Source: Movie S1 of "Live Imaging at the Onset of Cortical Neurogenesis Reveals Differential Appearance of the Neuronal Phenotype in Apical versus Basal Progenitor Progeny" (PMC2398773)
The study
The authors film progenitors that divide at the apical (ventricular) or basal side of the ventricular zone in embryonic mouse dorsal telencephalon. They examine cleavage orientation, polarity and daughter cell fate.

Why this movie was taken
It follows a neurogenic progenitor at the basal side of the ventricular zone. The tissue is an acute 500 µm slice culture of E10.5 dorsal telencephalon from a Tis21-nucGFP/Tubb3-mGFP double transgenic embryo. Both reporters are GFP, shown in white: nuclear GFP marks neurogenic progenitors and can be inherited by their progeny; membrane GFP (plasma membrane, processes, Golgi) marks neurons. Nuclear GFP spreads into the cytoplasm during mitosis. Single panel, two-photon, maximum intensity projection of selected planes (2.7 µm steps), one frame every 8 min; no printed clock or scale bar. Apical is presumably down, as in the matching figure. The red arrowhead in the first frame is not explained in the caption; it presumably marks the cell of interest.

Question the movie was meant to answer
How do this progenitor and any daughter cells behave over time, where do they move, and does membrane GFP appear in any of them, and when?

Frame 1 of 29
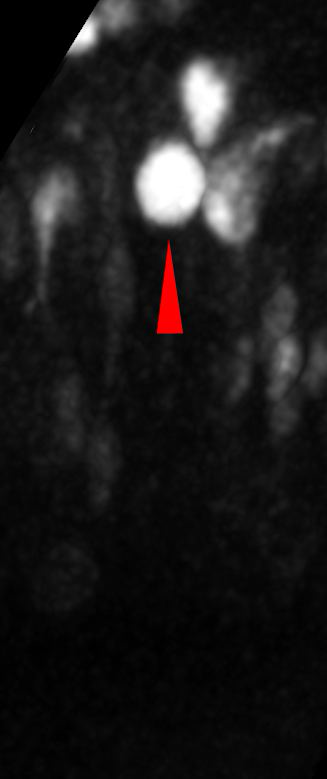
The dorsal telencephalon at E10.5 is a thin pseudostratified neuroepithelium just beginning to make neurons. Its progenitors span the wall, and their nuclei normally migrate to the ventricle, presumably below, to divide. A minority instead divide near the basal side, where the first neurons gather. Progenitors committed to neurogenic division switch on Tis21-nucGFP, and neurons switch on Tubb3-mGFP. Because both are GFP, only location separates them: nuclear filling versus plasma membrane, processes and Golgi. Inherited nuclear GFP can also persist in daughters, so a bright nucleus alone does not prove that a cell is still a progenitor.

The marked cell sits basally, strongly GFP-positive, large and almost spherical, with no visible process. This fits a neurogenic progenitor rounded for mitosis, its nuclear GFP probably released into the cytoplasm, but the signal is too saturated to show chromosomes or a nuclear boundary, so late G2 remains possible. The neighbour touching it has a dimmer body, a brighter patch that could be Golgi or nuclear GFP, and a process reaching basally and sideways, as expected of a young neuron. Faint, radially elongated profiles deeper in the wall are probably weakly Tis21-positive nuclei. The film will test whether the marked cell divides here and whether its daughters acquire membrane GFP.

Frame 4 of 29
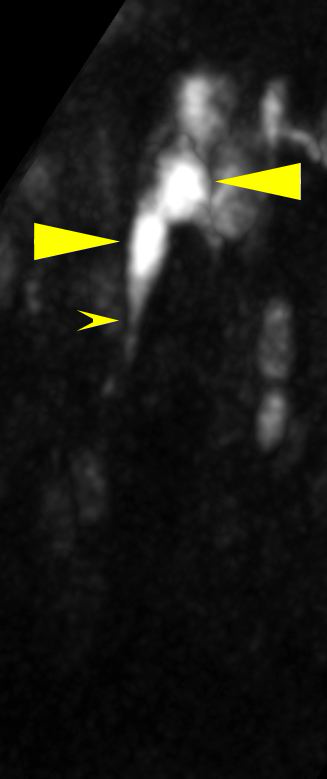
The marked progenitor completes mitosis at the basal side without going to the ventricle, which settles the earlier late-G2 doubt. It elongates obliquely by 8 min and is two closely apposed, strongly GFP-positive daughters by 16 min. Their axis is oblique to the radial direction, so one daughter lies slightly more apical.

By 24 min the daughters differ. The more apical one has slimmed, shifted apically and tapers into a process pointing toward the ventricle, while its sister remains a compact body in place, with at most a short basal tip.

The process is probably lit by Tis21-nucGFP left in the cytoplasm after mitosis, before nuclear re-import finishes. New Tubb3-mGFP seems unlikely so soon, though it cannot be excluded. The process may be growing anew, or a thin inherited process may be filling with GFP: a faint strand lay along this path earlier, although it could belong to a neighbour. Neither daughter's fate is readable yet.

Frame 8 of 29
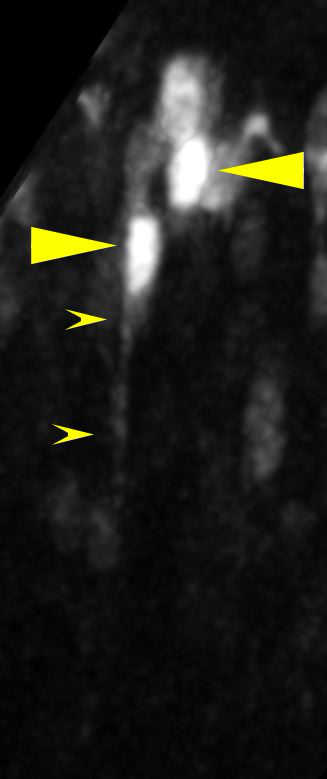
The two daughters separate and take on different shapes. The more apical one keeps its body almost in place while its process reaches further toward the ventricle. Measured against deeper nuclei, the visible tip advances by well over a cell-body length, most of it by 32 min and the rest more slowly up to 56 min. Whether it contacts the ventricle cannot be seen.

Cytosolic GFP should fill an existing process within seconds to minutes, so a slowing advance spread over half an hour favours real growth over filling. A thin inherited process cannot be ruled out.

Between 32 and 56 min the process dims by about two fifths near the body, but its far part keeps its brightness, while both bodies become smooth, intensely bright ovals. The proximal dimming fits Tis21-nucGFP returning to the re-formed nuclei. The lasting distal signal fits less well: after another subapical division in this study (Movie S2), the GFP-lit processes are short and mostly fade within about 20 min, although that movie's harsher contrast could hide a faint one. Early Tubb3-mGFP is therefore possible here, but neither daughter shows a distinct membrane outline or Golgi spot, and saturation could hide them.

The sister stretches from a compact body into a radially aligned oval and shifts slightly basally, opening a gap by 48–56 min. It shows no comparable apical process. This asymmetry does not yet reveal fate: young neurons and progenitors can both carry apical processes.

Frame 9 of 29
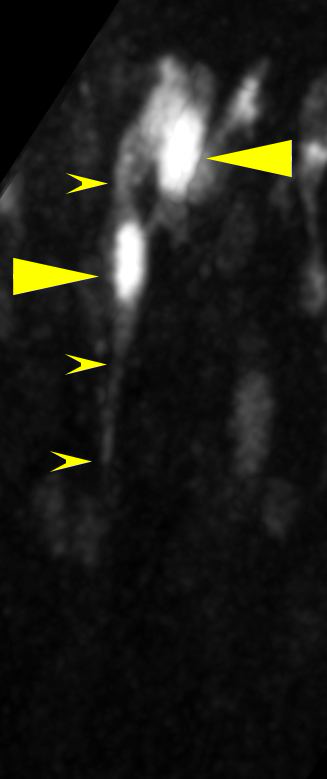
The more apical daughter now looks bipolar. As well as its apical process, a broad, dim, grainy extension runs from its basal end and curves toward the basal cell cluster, and the authors now mark it with an arrowhead. A fainter column already lay here at 56 min, so this is probably a basal process filling or thickening rather than wholly new growth. A neighbour's overlapping process is possible in this projection.

The gap between the daughters widens mainly because the sister moves basally by about a third of its body length; this daughter's body shifts toward the ventricle by little more than the deeper tissue's own uncertain drift. The apical process is still present, with a somewhat fuller base, so its earlier dimming was not retraction. A thin oblique strand between the daughters could be a process of either one or a neighbour's.

Bipolar shape alone fits a radially attached progenitor or a migrating young neuron. Neither daughter shows a clear membrane outline or Golgi spot, so Tubb3-mGFP onset remains unproven, although it could contribute to the dim processes.

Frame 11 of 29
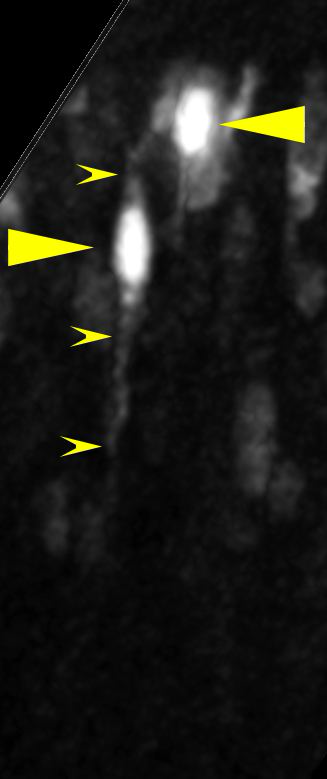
The basal sister keeps moving toward the pial side, by about half its body length relative to deeper nuclei. By 80 min a thin strand trails from beneath its apical end. This may be a trailing process of the sister, though an adjacent cell's process could project here too.

The more apical daughter stays bipolar, and its body also shifts slightly basally, so both daughters are now moving toward the pia, the sister faster. Its apical process is now easier to follow, thin, wavy and beaded, with a small bright swelling where it leaves the body. That swelling could be a Golgi beginning to carry Tubb3-mGFP, or just GFP-filled cytoplasm. The broad basal extension has thinned to a tapered tip with a faint strand, so part of its earlier width probably came from an overlapping neighbour.

Beside the sister, a dimmer cell shows a brighter rim, a patchy interior and a basally directed process, probably a young neuron carrying Tubb3-mGFP. Neither daughter shows such a rim, although saturation could conceal one.

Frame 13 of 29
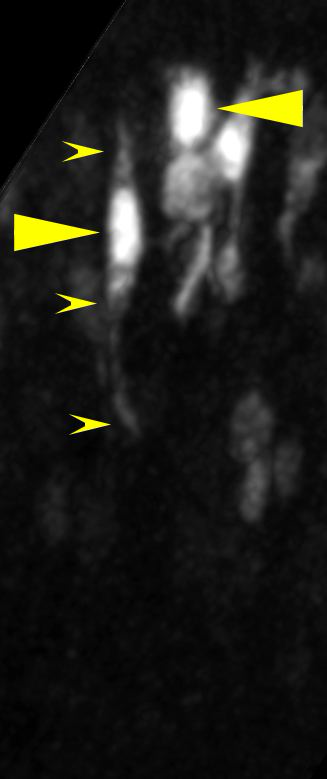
Membrane GFP may now be appearing in the more apical daughter. By 96 min the small swelling at its apical base has become a larger, uneven patch, set off from the saturated nucleus by a thin darker gap. This position and texture fit a Golgi and nearby membrane starting to carry Tubb3-mGFP, although residual cytoplasmic GFP could look similar.

Its processes are also being remodelled. The visible apical process is shorter, ends bluntly at 88 min, then curves and seems to split into two faint strands. That suggests partial retraction or branching, but its thin distal part may have left the projected planes. The basal process lengthens to a clear taper, supporting true bipolarity.

Both daughters shift slightly basally. The sister still shows no clear membrane outline or process, and the strand I tentatively gave it now fits the dimmer cell beneath it better. A bright neighbour with an apical process appears beside the sister, probably entering from another plane.

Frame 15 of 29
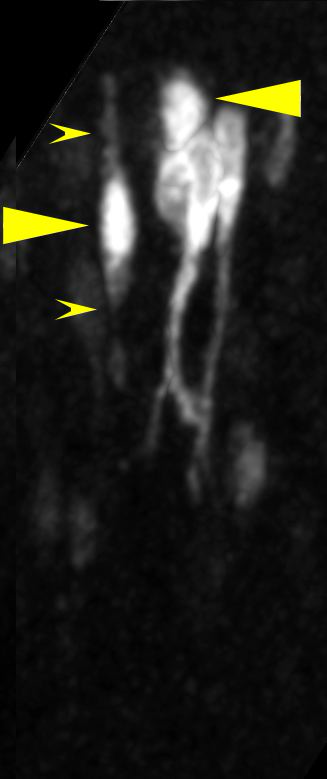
The more apical daughter keeps its body nearly in place while remodelling its two ends. Its basal process reaches about half a body length further toward the pia by 104 min, then changes little. The visible apical process dims and ends closer to the body, which fits partial retraction, though its tip could have left the projected planes.

The apical patch I read as a possible Golgi does not hold its shape: it smooths into a dim cone tapering into the process. That weakens the case for Tubb3-mGFP onset and makes residual cytoplasmic GFP at least as likely.

Neighbouring neurons now show what clear membrane GFP looks like: bright rims around dimmer interiors, intense apical patches that are probably Golgi, and long apical processes, one forked. Their sudden brightening and lengthening together suggest that they entered the projected planes, with some growth possible. The basal sister stays near the pia, looks broader and less saturated, and abuts these neurons, but has no unambiguous membrane outline of its own.

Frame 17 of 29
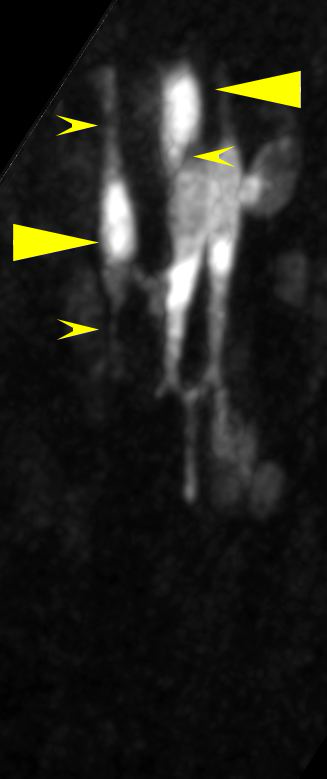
The basal sister now becomes polarised along the radial axis. By 128 min its body is slimmer and its apical end narrows into a short process, newly marked by the authors. Bright neurons directly beneath hide where this process ends. A brief wisp at its basal end at 120 min is gone 8 min later, so it may be a short-lived protrusion or a neighbour's. Still no rim or Golgi patch identifies membrane GFP in either daughter.

The more apical daughter hardly moves and stays bipolar. A thin strand persists beyond its dim apical cone, so the retraction I suggested earlier was more likely dimming.

The neighbouring neurons are remodelling faster. Their bright, probably Golgi, patches shift apically into the processes, further than the cell bodies do, and one branch of the fork shortens to a stub while the other persists. A grainy side projection spans toward the apical daughter, but its owner is unclear.

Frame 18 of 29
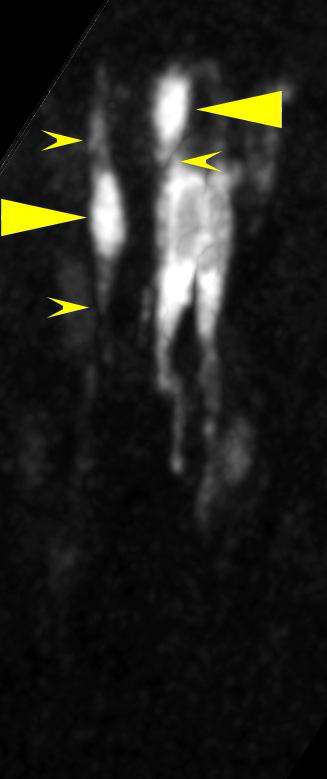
Both daughters hold their positions at 136 min, while the more apical one looks increasingly like a slender bipolar cell. Its body is now a spindle tapering into both processes. A faint, broken strand lies further toward the ventricle along the apical process's path. If it belongs to this cell, the process is longer than it appeared and was dimmed rather than withdrawn. Part of this may reflect a shift in the projected planes, since dim neighbours also fade or change here. The sister keeps its tapered apical end against the neurons. Neither daughter yet shows a distinct rim or Golgi patch.

The adjacent neurons show that pattern more clearly, with membrane GFP outlining a dimmer interior, probably the nucleus. The probable Golgi patch in one has broadened and spread apically. The forked junction resolves into a single kinked process whose swollen tip lies closer to the cell bodies, suggesting branch loss and slight retraction. The side projection toward the apical daughter has mostly gone, so it was probably transient or out of plane.

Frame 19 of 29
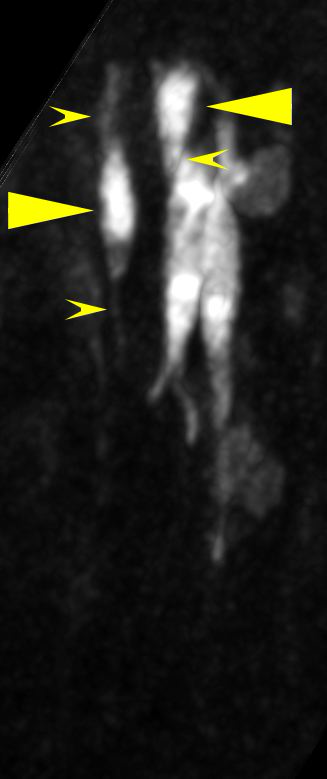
The neighbouring neurons reorganise most over this interval, while the sister holds its radial position and the more apical daughter edges basally by only about a fifth of a body length. In each neuron the broad bright apical region condenses into a compact spot in the body, which fits a Golgi rich in Tubb3-mGFP gathering together, though a change in the planes sampled could sharpen it too. A dim, grainy rounded cell beside the neurons, visible at 128 min and nearly lost at 136 min, is back, so the sampled planes have probably shifted. One neuron again shows two apical branches, so the branch loss I inferred at 136 min was wrong or was quickly followed by regrowth. The other's process is visible further toward the ventricle.

The more apical daughter's bright nucleus now ends sharply against a dim apical cone, supporting Tis21-nucGFP confined to the nucleus and only weak signal in cytoplasm or membrane. Its thin apical process persists. The sister has become a wedge tapering apically toward a new bright patch. That patch could be a Golgi or swelling in the sister's process, or belong to the neuron beneath, so it does not establish membrane GFP in the sister.

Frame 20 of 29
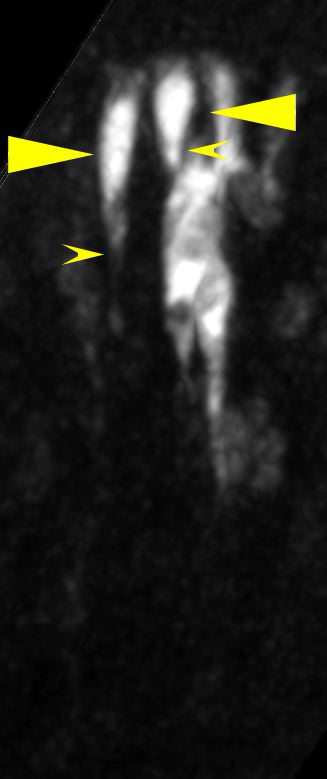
The more apical daughter suddenly carries its cell body toward the pia. By 152 min it has moved basally by more than half a body length, while its sister and the neurons' cell bodies barely shift, so tissue drift cannot explain the change. Its bright nuclear region lengthens and becomes uneven, occupying the path of the former basal process, while the dim cone and thin apical process trail behind. This looks like somal translocation, with the nucleus probably pulled or pushed along the basal process by cytoskeletal motors. Early cortical neurons are known to move this way, but basal nuclear migration in a progenitor could look similar, so the jump does not settle fate. No distinct rim or Golgi patch yet shows membrane GFP.

The sister stays put with a sharper apical taper. The bright patch beneath it now looks more like part of the neuron. The neurons' visible apical processes shorten, through retraction or a shift in sampled planes.

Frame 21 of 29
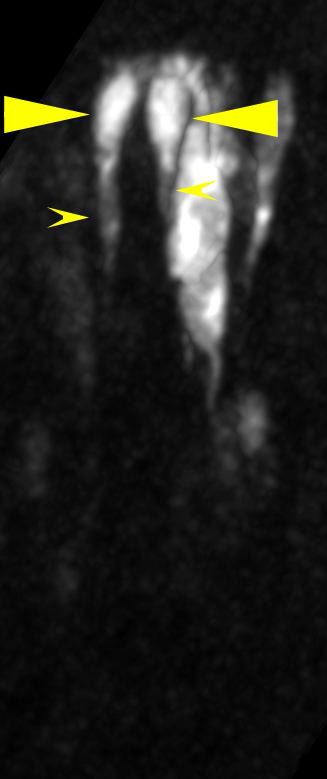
The more apical daughter completes its catch-up. By 160 min its body has moved about another half body length basally and lies level with its sister beneath the pia, while the sister barely moves. The nuclear region shortens to an oval, as if the nucleus had stretched during the fast phase and relaxed on arrival. The apical process trails behind, broader near the body, with its visible end closer to the pia. It is probably being drawn in after the soma, though its thin tip could simply have dimmed.

A small bright patch now sits just apical to this nucleus, beyond a slight dark gap, with a grainy process below. That is where the neighbouring neurons carry their probable Golgi, so early Tubb3-mGFP is plausible, but cytoplasmic GFP remains possible.

The sister's apical process is now clearly separate from the neurons, dim and tapering alongside them. Another slender cell with a bright apical spot appears nearby, probably a neuron entering the sampled planes.

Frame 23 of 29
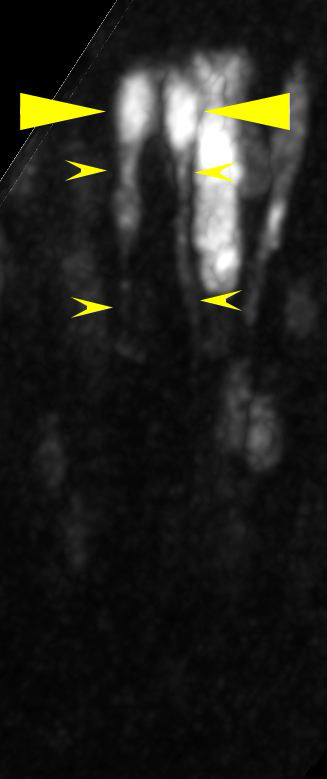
Both daughters now sit side by side beneath the pia, each trailing a long apical process. The sister's process, only a short taper at 160 min, can be followed by 176 min as a thin, fairly even strand about three body lengths long, reaching past the neurons. Because the neurons overlapped this path earlier, exposure may explain much of the lengthening. The other daughter's thin distal strand reappears, so the drawing-in I suggested at 160 min was probably dimming.

Since the soma moved, that daughter's proximal apical process has stayed more than twice as bright as in the 40 min before the move, while its nuclear region has dimmed slightly. Inherited Tis21-nucGFP returning to the nucleus would do the reverse, so new Tubb3-mGFP along the membrane becomes more likely, though cytoplasm trailing behind the soma or a change of depth could contribute.

The patch I considered a Golgi is still in place just apical to the nucleus at 168 min, with further spots below it. By 176 min it is faint, and a larger swelling further down the process dominates. Vesicles or cytoplasm moving down the process could do this, but so could a Golgi that stretches: in radial glia the Golgi lies in the apical process and compresses and extends like an accordion (PMC4754753).

The neighbouring neurons' bodies shift toward the pia, mainly after 168 min, probably by somal translocation, although changed plane sampling may contribute.

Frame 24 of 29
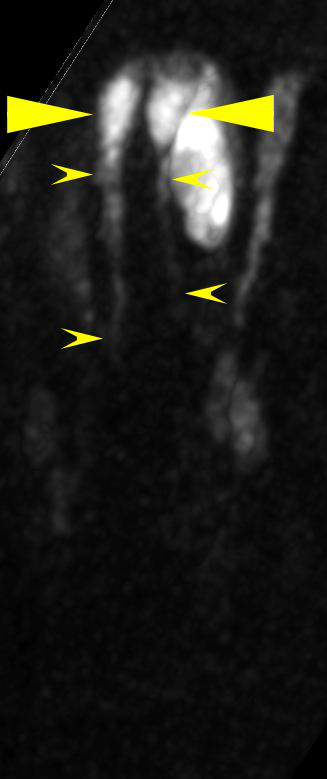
Both daughters stay docked beneath the pia at 184 min while their apical processes change in different ways. In the originally more apical daughter, the distal swelling seen at 176 min weakens, and the process becomes more even and can be followed further toward the ventricle. A small brighter spot again lies just apical to the nucleus, almost touching it, where the patch lay at 160–168 min. A Golgi that spreads and gathers again would fit, as would separate clusters of vesicles passing through. The process keeps its raised brightness, as early Tubb3-mGFP along the membrane would produce, but residual cytoplasmic GFP is not excluded.

The sister's body is broader and more uneven in brightness, and its process is dimmer and traceable over a shorter distance, perhaps by leaving the sampled planes. Neither daughter has a clear rim.

The neighbouring neurons pack into a compact oval, their apical ends shifting toward the pia further than deeper nuclei do. This continues their probable somal translocation, with bright membrane borders and a Golgi-like patch persisting. A dim arch, hinted at earlier, spans the basal ends of daughters and neurons, possibly neurites or another cell.

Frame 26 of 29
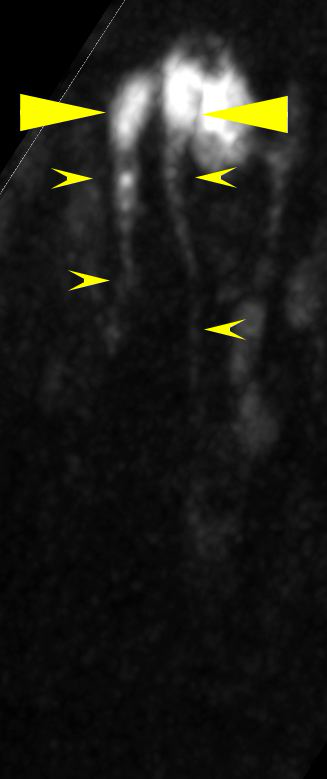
The neighbouring neurons finish a rapid move toward the pia: by 200 min their cell bodies lie beside the sister. Their apical ends shift by about a body length in 16 min, while the daughters hardly move, supporting active somal translocation over drift. They move into the region of the dim arch, which may partly have been their own leading processes.

In the originally more apical daughter, the spot in the proximal apical process sharpens at 192 min and is brighter and more compact at 200 min, clearly separated from the nucleus. It lies where the weaker spots lay at 160–168 and 184 min, and where the neurons carry their probable Golgi, so this looks like one structure filling up rather than a passing swelling. That strengthens the case for Tubb3-mGFP onset. A vesicle cluster remains possible, and position alone does not identify a neuron, since radial glia also keep their Golgi in the apical process (PMC4754753); it is the membrane GFP filling it that would.

The sister's apical process is continuous for several body lengths at 192 min, then fades distally. Its quick reappearance supports my reading that it had left the sampled planes. The sister brightens, but shows no distinct Golgi patch or rim.

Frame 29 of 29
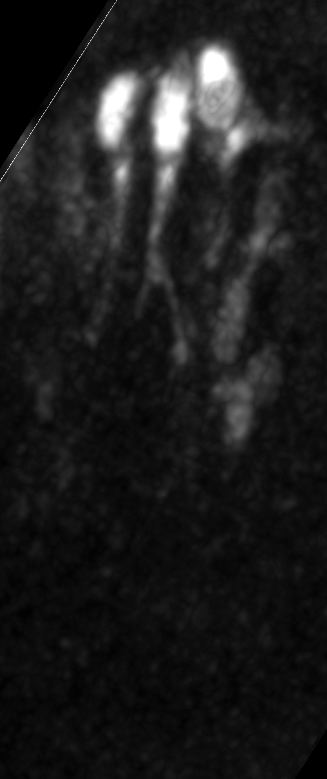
Both daughters now look like young neurons, so this basal division probably produced two. The sister gains what it lacked: at 216 min a small bright spot appears just apical to its nucleus, and by 224 min it is an elongated patch leading into a thick, bright process. This fits a Golgi and plasma membrane filling with Tubb3-mGFP. The other daughter's spot persists through 208–224 min, and at 224 min a darker gap separates it from a sharply bounded nucleus, strengthening the same reading. The nuclei probably still hold inherited Tis21-nucGFP. Residual cytoplasmic GFP is now less likely, although neither cell shows a clear rim, and changed plane sampling may explain part of the sister's abrupt brightening. The authors no longer mark the daughters after 200 min, so I follow them by position; at 208 min the sister is partly merged with a bright neuron.

The bodies stay beneath the pia while their ends remodel. At 208 min the originally more apical daughter's basal end bends into a short arm running sideways beneath the pia toward its sister. By 216 min only a dim arc is left. This could be a brief tangential protrusion of its leading end, or a neighbour's neurite crossing it. The sister's apical process, barely visible at 208 min, ends in a loop at 216 min and a fork at 224 min, as in the earlier neurons, though an overlapping process is possible. Neither daughter divides during the film, but it is too short to exclude later division.

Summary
In the E10.5 telencephalon, a Tis21-nucGFP-positive neurogenic progenitor rounds up at the basal side of the ventricular zone and divides there by 16 min, without first going to the ventricle. Its daughters then reach the same layer by different routes. The more apical daughter has a ventricle-directed process by 24 min and appears bipolar from 64 min. It creeps basally by a little under one body length over the next 80 min, then covers about another in only 16 min (144–160 min), probably by somal translocation along its basal process. The sister shifts basally early, remains near the pia, and shows a short apical taper by 128 min. By 176 min both lie side by side beneath the pia with long apical processes. Neighbouring Tubb3-mGFP neurons make a similar pia-directed move, mainly from 168 to 200 min. A juxtanuclear spot and a brighter apical process suggest membrane GFP in the first daughter from about 160 min, more convincingly from 192 min, and a similar patch suggests it in the sister from 216 min. Their nuclei probably retain inherited Tis21-nucGFP throughout.

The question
The movie answers this partly. Division and movement are clear: the progenitor divides basally (frames 1–4), one daughter remains below its sister (frames 11 and 18), then rises beside it (frames 20–21), and neither divides again by 224 min. Membrane GFP is probable rather than proven. In the originally more apical daughter, a Golgi-like spot lies just apical to the nucleus from 160 min, is weak at 176–184 min, and sharpens from 192 min (frames 21–29). Its proximal process is also about twice as bright from 152 min as in the 40 min before. The sister shows a similar patch and bright process at 216–224 min (frames 28–29). Onset could be earlier. The first daughter's process stays visible for over an hour after division, whereas in another subapical division from this study (Movie S2) the GFP-lit processes mostly fade within about 20 min, although that movie's contrast is harsher. Two neurons are the likeliest outcome, but saturated nuclei, a shared fluorophore, shifting planes and short follow-up leave doubt.

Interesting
First, the more apical daughter creeps, then jumps: its soma moves several times faster for about 16 min while its apical process remains. In other migrating neurons, leading-process extension raises membrane tension and triggers actomyosin-driven somal translocation (PMC11790904). Pial attachment of the basal process could do something similar here, but that is a guess. I am confident of the jump, not the trigger. Labelling membrane and centrosome, then inhibiting myosin II or dynein, would test it.

Second, sisters of probably the same fate differ within 8 min of separating: only one shows a long apical process. Unequal inheritance of a process or polarity cues could explain this, or simply starting position. I am moderately sure of the asymmetry. Sparse membrane labelling through mitosis, with Par3 or centrosome markers, could separate these.

Third, apical processes appear to fork and remodel in neighbouring neurons and, at 224 min, in the sister. They may be exploring, or withdrawing after losing ventricular contact. My confidence is low because processes overlap. Single-cell labelling with finer z-steps, plus an apical junction marker, would test this.

